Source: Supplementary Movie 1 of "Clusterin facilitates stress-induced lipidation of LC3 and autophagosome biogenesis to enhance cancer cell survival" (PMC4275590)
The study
The authors stress cultured human cancer cells, mainly prostate cancer lines, with starvation or anticancer drugs, raise or lower the level of the stress-activated chaperone clusterin (CLU), and test its relation to autophagy, the process by which cells enclose material in autophagosomes and degrade it in lysosomes.

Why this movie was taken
It adds live imaging to still images of fixed cells. Living PC3 human prostate cancer cells were co-transfected with GFP-CLU (green, reports clusterin) and RFP-LC3 (red, LC3 being a protein used to mark autophagosomes); where both signals overlap, the merged image looks yellow or orange. One day later they were starved in HBSS/HEPES for 2 hours, to induce autophagy, and then filmed. Single merged panel, Zeiss LSM 780 confocal, 63x oil objective, 4.8x digital zoom, one image every 5 s. The file has 60 frames, so about 5 min if each frame is one acquisition. No printed clock or scale bar; pixel size not stated.

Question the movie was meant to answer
How are clusterin and LC3 distributed relative to each other in living starved cells, and how does this change over time?

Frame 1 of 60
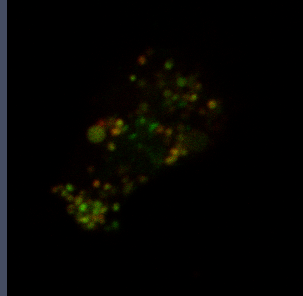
This is one PC3 prostate cancer cell, two hours into starvation; its body is faintly outlined by diffuse LC3 that has not joined vesicles. In other mammalian cells, nutrient loss quiets mTORC1 and frees the autophagy machinery to build a cupped membrane; LC3 is attached to its lipid and stays on as the cup closes into an autophagosome, which then fuses with lysosomes. Clusterin is normally secreted, but endoplasmic reticulum stress can redirect it to the cytosol (PMC5678579). The experiment asks whether clusterin accompanies LC3 on these structures and whether the two stay together.

Both proteins are already concentrated in about 58 detectable vesicle-like bodies, densest in a cluster at one end of the cell, with little diffuse signal between them. Nearly all carry some of both reporters, in widely varying ratios: about one in six is mostly GFP-CLU (perhaps secretory compartments) and a few are mostly RFP-LC3. The latter could be autophagosomes poor in clusterin or acidic autolysosomes, where GFP is quenched and RFP persists. One large round body contains both throughout, and a larger, fainter one lies on the opposite side of the cell; these may be fused, swollen compartments or overexpression aggregates. The pattern fits active autophagy, but without a fed cell it cannot show that starvation caused it, and overlap at this resolution does not prove binding.

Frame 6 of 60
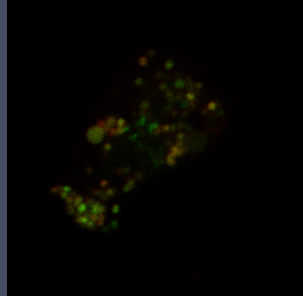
Over about 25 seconds the vesicles shift position but largely keep their protein content, so clusterin and LC3 appear to travel together as stable occupants of the same bodies. Just outside the dense cluster, an LC3-rich body draws close to a neighbour carrying both reporters. They overlap briefly as one elongated shape, then appear as two bodies again, the first still LC3-rich. This looks more like a passing contact or transient tethering than full fusion, which should have blended their contents, though they may simply have crossed at different depths.

Most other bodies only jostle, and the packed cluster and the large round body hold their places. In other cells, autophagosomes move along microtubules by dynein toward lysosomes, but no sustained directed run is clear here; confinement or tethering probably limits movement. The irregular, clusterin-rich, LC3-poor patches in the cell interior also stay put and only change outline slightly, consistent with Golgi or ER carrying clusterin for secretion.

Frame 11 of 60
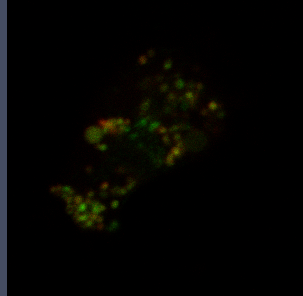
A small body carrying both clusterin and LC3 separates into unequal parts as it reaches the large round compartment. It moves there within about 10 seconds and lengthens. The end facing the compartment is then dim and relatively LC3-rich, while the far end is bright and clusterin-rich, and the LC3-to-clusterin ratio of the bright end falls by about a third in 15 seconds. The loss is too quick and local for bleaching. What looked like one dual-labelled body was therefore probably two overlapping vesicles sliding apart, though a single body dividing its contents is possible. In other cells, tethering complexes hold autophagosomes, endosomes and lysosomes together before SNARE proteins fuse them. The LC3-rich end may be docked in that way, but the outlines stay distinct and the compartment does not grow, so fusion is not shown.

Near the cell's edge, an elongated dual-labelled structure stretches, shortens, then extends in a bent chain toward the dense cluster. This could be a flexible tubule or several vesicles sliding along one track. One clusterin-rich body on the far side of the cell disappears within 5 seconds, too abruptly for digestion; it probably left the focal plane. Elsewhere, clusterin and LC3 remain together on most bodies.

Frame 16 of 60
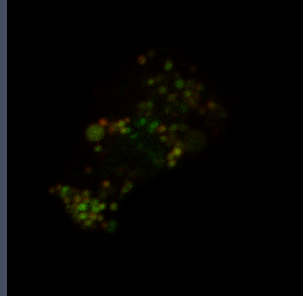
The large round compartment now gives the best candidate for vesicle fusion so far. A small, clusterin-rich body also carrying LC3 emerges beside the adjoining LC3-rich group and presses against the large compartment over about 10 seconds. The joint outline then becomes a teardrop, and 5 seconds later only the round shape remains. This sequence fits docking, membrane merger and rounding up, as in fusion among autophagosomes, endosomes and lysosomes elsewhere. The compartment gains no measurable size or clusterin, however, so the small body could instead have slipped above or below the focal plane.

At the lower edge, the dim LC3-rich part that lay nearest the compartment vanishes within 5 seconds, and the clusterin-rich body is left alone across a gap. Near the cell's far edge, a bright dual-labelled body loses more than half its clusterin signal but only about a third of its LC3 within 15 seconds. That uneven loss suggests that a clusterin-rich vesicle overlapping an LC3-rich one moved out of focus, although GFP quenching by acid could contribute. The LC3-rich group also splits, one body staying against the large compartment, and the bent chain near the cell edge shortens to a compact pair. Most bodies still carry both proteins, but these two show that shared signal in a spot need not mean one vesicle.

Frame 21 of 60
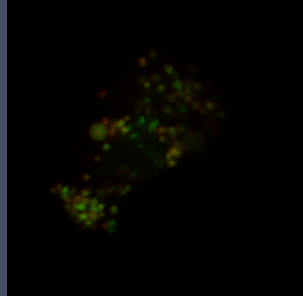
The large round compartment now appears to release a small body, or to uncover one. A dim bulge carrying both clusterin and LC3 forms at its lower edge, stands out as a separate body 5 seconds later, and after another 5 seconds lies clearly apart, toward the dense cluster. It could be a bud cut from the compartment, much as lysosomes and endosomes elsewhere shed membrane, or a vesicle sliding out from beneath. The second possibility weakens my earlier fusion reading, because the body that vanished there may only have passed behind. The large compartment itself drifts toward the LC3-rich group and closes the gap without an obvious change in its protein ratio.

An LC3-rich, clusterin-poor body brightens above it within about 10 seconds, and an LC3-rich body near the dense cluster vanishes within 5. Autophagosomes generally take minutes to build or clear, so both probably crossed the focal plane. On most other bodies, clusterin and LC3 remain together.

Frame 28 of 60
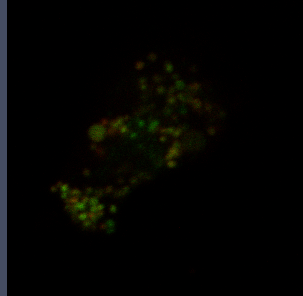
LC3-rich, clusterin-poor bodies come and go within seconds, while dual-labelled vesicles mostly persist. The LC3-rich body that had brightened above the large round compartment is gone 5 seconds later, which supports my view that it crossed the focal plane. Another appears below the compartment, is brightest about 20 seconds later, then moves toward it and dims beside a small dual-labelled body. That could be an autophagosome or acidic autolysosome making contact, but the dimming probably reflects movement in depth, since the compartment's size does not change and its protein ratio follows the whole cell's.

The small body released or uncovered earlier stays away for about 5 seconds. It then vanishes from there just as a body of similar protein ratio reappears close below the compartment, where it remains, dimly, to the end of the interval. The simplest reading is a vesicle that went out and came back, so budding remains unproven. The clusterin-rich body nearby fades over about 25 seconds, probably out of focus.

Dual-labelled vesicles now line up along the cell edge, extending from the dense cluster toward the opposite end. They probably share a microtubule track, though I cannot follow one vesicle along its length. Clusterin and LC3 still share most bodies, and the clusterin-rich interior patches hardly move.

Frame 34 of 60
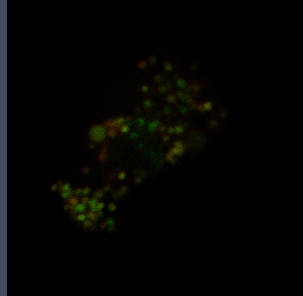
Clusterin rises abruptly at an LC3-rich spot near the cell's far edge. Over about 10 seconds the clusterin signal grows about fourfold and LC3 between two- and threefold, so the spot changes from LC3-rich to a bright dual-labelled body. It lies where a bright dual-labelled body dimmed earlier, losing clusterin faster than LC3. Recruitment of both proteins would probably take longer, so a clusterin-rich vesicle arriving from another depth, and perhaps docking beside the LC3-rich one, is likelier.

Other dual-labelled vesicles keep rearranging by short moves. Beside the faint large round area opposite the dense cluster, a small body closes the gap to an elongated dual-labelled group within about 10 to 15 seconds and loses its separate outline. This fits docking and perhaps fusion, but both partners have similar protein ratios, so no mixing could be detected. In the outer part of the cell, a dual-labelled pair swings side by side, dims, and returns as one body, perhaps because one left focus.

The row along the cell edge breaks up, weakening my shared-track suggestion. A bright dual-labelled body appears there within about 10 seconds and moves inward briefly, probably from another depth. LC3-rich material below the large compartment brightens again, which argues that its earlier dimming was not absorption.

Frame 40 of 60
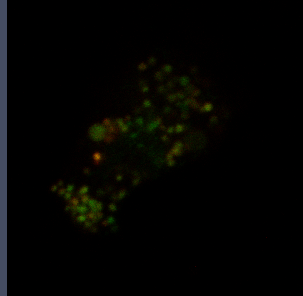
An LC3-rich autophagic structure separates from the group beside the large round compartment and changes shape. It first stretches as a strand reaching up to that group, and the link is lost within about 15 seconds. The strand then swings sideways and gathers into a compact bright body with a dim tail. It could be a flexible tubule shed from a neighbour and rounding up, or small autophagosomes converging. The brightening takes only about 10 seconds, and clusterin signal rises in the core along with LC3. New LC3 lipidation generally takes minutes, so a strand turning end-on or moving into focus is more likely than fresh recruitment.

The remaining LC3-rich bodies pack against the large compartment, but its clusterin-to-LC3 ratio holds, so prolonged contact still brings no visible mixing. At the dense cluster's edge, an elongated dual-labelled pair becomes one compact body, through fusion or overlap. Most other vesicles only jostle, keeping both proteins.

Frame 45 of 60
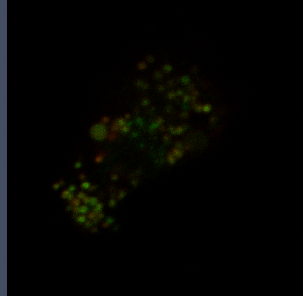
The bright LC3-rich structure that had just compacted now fades, and its dim tail switches from the side facing the dense cluster to the side facing the large round compartment. LC3 in its core halves over about 25 seconds and clusterin falls slightly more, with a brief partial recovery. A tilting or twisting body moving in depth explains this better than LC3 being removed or degraded, and supports my view that the earlier brightening was not fresh recruitment.

Late in the interval, a clusterin-rich body with some LC3 appears beside it, then brightens and shifts outward within 5 seconds. A gap separates the two from the start, so it probably rose into focus rather than budding off.

The LC3-rich group beside the large compartment dims and loosens, but it does not leave: one body rests on the compartment's upper edge and a fainter one still adjoins its lower side. The compartment's protein ratio follows the slow drift of the whole cell, so this lasting contact again brings no detectable mixing. In the dense cluster, dual-labelled vesicles reshuffle, and one clusterin-rich member stands out at its edge, while most bodies still carry both proteins.

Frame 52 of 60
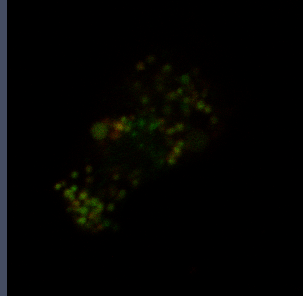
The compact structure that had twisted now loses the part that carried clusterin. Within 5 seconds its clusterin signal falls almost to background while well over a third of the LC3 stays, slightly nearer the large round compartment, as a dim body almost free of clusterin. A dual-labelled vesicle probably dropped out of focus and uncovered its LC3-only tail. Acid quenching would also remove GFP first, but LC3 fell by more than half at the same moment and the remaining signal lies where the tail was, so quenching alone does not explain it. The remnant flickers, spreads toward the compartment and has nearly gone about 25 seconds after the loss.

The clusterin-rich neighbour moves toward the dense cluster for about 10 seconds, and what appears to be the same vesicle is then farther out again. Such reversal fits tethered or back-and-forth motor movement rather than delivery. The clusterin-rich body at the cluster's edge briefly elongates, then becomes hard to separate from the cluster, by joining it or by overlap.

Beside the large round compartment, one spot in the LC3-rich group brightens in both reporters within 5 seconds and stays bright, consistent with two vesicles converging and perhaps fusing. The compartment shows no change in protein ratio of its own, so contact still brings no detectable exchange.

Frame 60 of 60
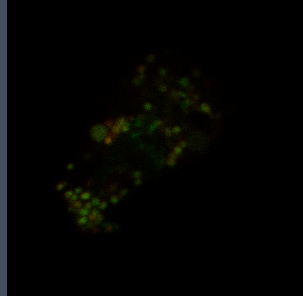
The autophagic bodies are still remodelling near the large round compartment as the movie ends. An LC3-rich body appears along the compartment's lower side within 5 seconds, joined at first to the adjoining group. The last trace of the strand's LC3-rich remnant had just faded toward this place, so the body may be that remnant returning, a fragment of the group, or a vesicle sliding past. It stays there, and about 30 seconds later it brightens in LC3 and clusterin together against the compartment; new recruitment would probably be slower than this last step. The bright spot I thought might be two vesicles fusing fades within about 20 seconds, so temporary overlap now seems likelier.

In the dense cluster, a dual-labelled body brightens, meets a neighbour and becomes one elongated body that persists for about 15 seconds, through fusion or stacking. The clusterin-rich vesicle outside moves outward, dims and reappears.

Over roughly five minutes, clusterin and LC3 remain together on most bodies, which supports lasting association with shared compartments, although a few spots gained or lost one protein more than the other. Without a measure of degradation the movie cannot show whether clusterin promotes autophagy.

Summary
In starved cells generally, reduced mTORC1 signalling lets LC3-bearing membranes enclose cytoplasm as autophagosomes, which later fuse with lysosomes. Clusterin is normally secreted, but stress can redirect it to the cytosol (PMC5678579). In this PC3 cell, after two hours of starvation, both proteins already occupied about 58 detectable vesicle-like bodies at 0 s, densest in a cluster at one end. Over about 295 s, most bodies jostled or made short moves and kept both proteins, while clusterin-rich interior patches barely moved.

Contacts were frequent and mostly brief. A small body seemed to merge with the large round compartment at about 75 s, but the compartment gained nothing measurable. Another body emerged there by 100 s and apparently came back by 110 s, so neither fusion nor budding is proven. From about 165 to 230 s an LC3-rich strand compacted, brightened and twisted; its clusterin-bearing core then dropped out, leaving an LC3-only remnant that faded by 255 s. The cluster and large compartment persisted to the end. I saw no clear autophagosome birth or digestion.

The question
The movie answers the question partly. Clusterin and LC3 share most visible bodies throughout: over 90% of detected bodies show some of both, with roughly one in six to one in ten clusterin-rich (frames 1, 16, 28, 45 and 60). The two signals correlate at 0.71 in frame 1, against 0.21 when one is shifted, so crowding alone does not explain the overlap.

The association is not fixed in every spot. A dual-labelled body resolved into clusterin-rich and LC3-rich parts (25 to 40 s). A spot near the far edge lost clusterin faster than LC3 (50 to 65 s) and became bright and dual-labelled again (155 to 165 s). Vesicles moving past one another or through focus explain these best. By the end, LC3 signal across the cell had fallen about 40% and clusterin about 25%. The large compartment's LC3-to-clusterin ratio fell by about a fifth, as did the whole cell's, so bleaching probably explains the drift; red fluorescent proteins generally bleach faster (PMC4502450). One overexpressing cell, without a fed control, cannot show binding, starvation dependence or an effect on autophagy.

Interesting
1. LC3-rich bodies stay beside the large round compartment throughout, and its protein ratio changes no more than the cell's. They may be tethered to an enlarged autolysosome, or merely lie near an overexpression aggregate. Confidence is high for persistent proximity, low for tethering. Add LAMP1 and a membrane dye, deplete tethering proteins, and photobleach the compartment to test mobility and exchange.

2. GFP-CLU stays visible in most LC3 bodies. If GFP faces the lumen, these may be pre-lysosomal or poorly acidified; on the outer surface, it would escape quenching. The second is plausible because clusterin interacts with LC3 during mitophagy in oral cancer cells (PMC11210931). Confidence is high for the persistence, low for its cause. Use LysoTracker, bafilomycin, a pH-resistant clusterin tag and protease protection.

3. Some spots change their clusterin-to-LC3 ratio within 5 to 15 s. These may be separate clusterin and LC3 vesicles that touch and part, or one vesicle acidifying. Confidence is high for the changes, low for the cause. Image fast z-stacks with a lysosome marker, and repeat with bafilomycin.

